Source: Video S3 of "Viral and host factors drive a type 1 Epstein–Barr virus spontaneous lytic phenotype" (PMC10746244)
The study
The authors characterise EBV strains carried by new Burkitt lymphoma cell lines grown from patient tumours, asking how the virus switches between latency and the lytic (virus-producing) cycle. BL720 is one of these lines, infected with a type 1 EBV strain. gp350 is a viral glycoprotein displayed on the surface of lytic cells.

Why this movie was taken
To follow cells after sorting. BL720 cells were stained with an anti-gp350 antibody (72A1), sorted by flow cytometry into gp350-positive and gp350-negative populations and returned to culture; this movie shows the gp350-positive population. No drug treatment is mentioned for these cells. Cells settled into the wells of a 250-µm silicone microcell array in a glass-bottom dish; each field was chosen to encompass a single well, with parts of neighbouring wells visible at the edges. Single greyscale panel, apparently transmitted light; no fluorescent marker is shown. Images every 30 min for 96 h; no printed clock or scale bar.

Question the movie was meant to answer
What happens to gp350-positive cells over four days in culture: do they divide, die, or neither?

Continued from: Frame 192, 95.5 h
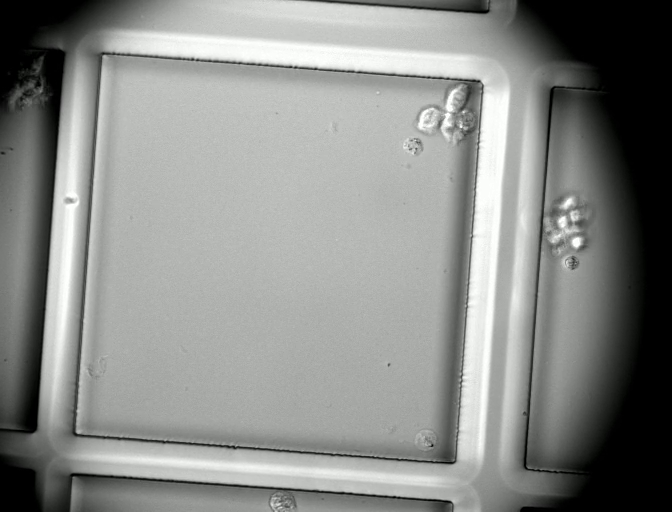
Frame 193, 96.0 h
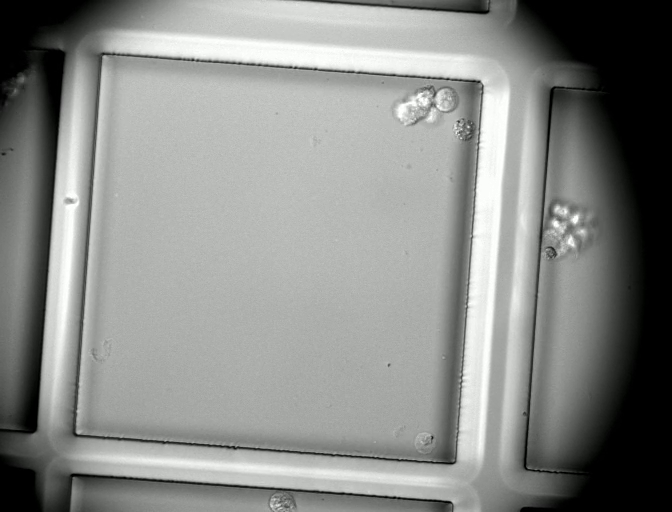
The surviving B cells crawl out of the corner again at about 0.5 µm per minute and reshape as they go, so contractile migration lasts to the final frame. One becomes a smooth sphere about 15 µm across, while its neighbours form a lumpy mass. Rounding has repeatedly reversed here, so it is not good evidence of mitosis.

A coarsely speckled body, about 14 µm across, is left by the side wall. It lies only about 6 µm from the grainy cell seen there at 95.5 h, so it is probably that second failing cell, with the earlier corpse hidden under the cluster; a single corpse dragged roughly 35 µm is less likely but possible.

In the neighbouring cluster, the small granular body is now against the wall beside a pale, grainy patch, suggesting the failed cell's remains were covered rather than dispersed, and several bright cells still crowd above it. No cleavage is seen. The original dead cell and ghost persist, so the four-day outcome is mixed: some cells died, and others survived, stayed motile and, in the first half of the watch, probably divided.

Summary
EBV-infected BL720 B cells sorted for gp350 crawl, adhere to one another, and show three fates in these wells: some die, some persist and some probably divide. Four cells began in the central well. Three clustered by 4 h through adhesion of unknown molecular basis. The fourth ballooned from 3–4 h into a compact core in a ragged halo, suggesting membrane failure; its remains lasted to 96 h. One clustered cell was granular by about 6.5 h and was carried along passively. The cluster roamed, up to 150 µm from its corner at 25 h, then slowed as more cells became polarised, and stayed mostly near its corner after 44 h. The large leader became a 17-µm sphere at 27.5 h and two elongated cells stood there by 28–28.5 h, suggesting division. Four large cells and one granular body were separable from 52.5–57.5 h, and the cluster's footprint roughly doubled before growth stopped. Cells repeatedly rounded and respread, so rounding alone did not mark mitosis. One large cell failed at about 86 h, yet survivors still crawled at 96 h. A neighbouring cluster grew from two visible cells to six or more. Viral state remained invisible.

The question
The movie answers partly: cells died, persisted and probably divided. The clearest deaths are the lone cell (3–15.5 h) and the large cell that became granular at 86–87 h; the small granular member probably failed within the first 6–7 h. Two non-granular clustered cells becoming four, with no cell seen entering, implies about two divisions. The first is well timed (27–28.5 h), the second was not caught, and cleavage was never seen. The neighbouring increase supports proliferation, although arrivals from outside the view are possible. Companion gp350-positive fields vary: two contain clusters growing to roughly eight or more cells, and another ends with no intact-looking cell in its central well. In the one gp350-negative movie the cells also multiplied, then most were shrunken or ghost-like by 96 h, with the same core-and-halo remains. Late death and this morphology therefore cannot be blamed on lytic infection alone. A few cells per well prevent estimating rates.

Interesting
1. The cells switch between polarised crawling and collective rounding, especially at 74–84.5 h. Shared adhesion or contractility signals could coordinate this. I am confident of the shape changes and unsure of coordination. F-actin and RhoA reporters, with LFA-1 or ROCK inhibition, would test it.

2. Granular bodies separate from and rejoin the live cluster (30–31, 56–57.5 and 86–96 h). Dying cells may retain adhesion, and if lytic could bring virus close to neighbours. Contact is clear; transfer is speculation. Annexin V, a membrane-permeability dye, a live BZLF1 reporter and labelled virions would show whether these cells are dying, lytic or transferring virus.

3. At least one gp350-sorted cell probably divided and others survived four days. Elsewhere, lytic reactivation gives abortive, reprogrammed and host-shutoff states (PMC11563402), so survival could reflect an incomplete lytic programme, return to latency, bound virions or sorting contamination. Survival is well supported, division moderately to well, and the cause is unknown. A nuclear marker with BZLF1 and late-gene reporters, imaged every few minutes beside gp350-negative cells, would separate these, as would resorting after acid-stripping virions.

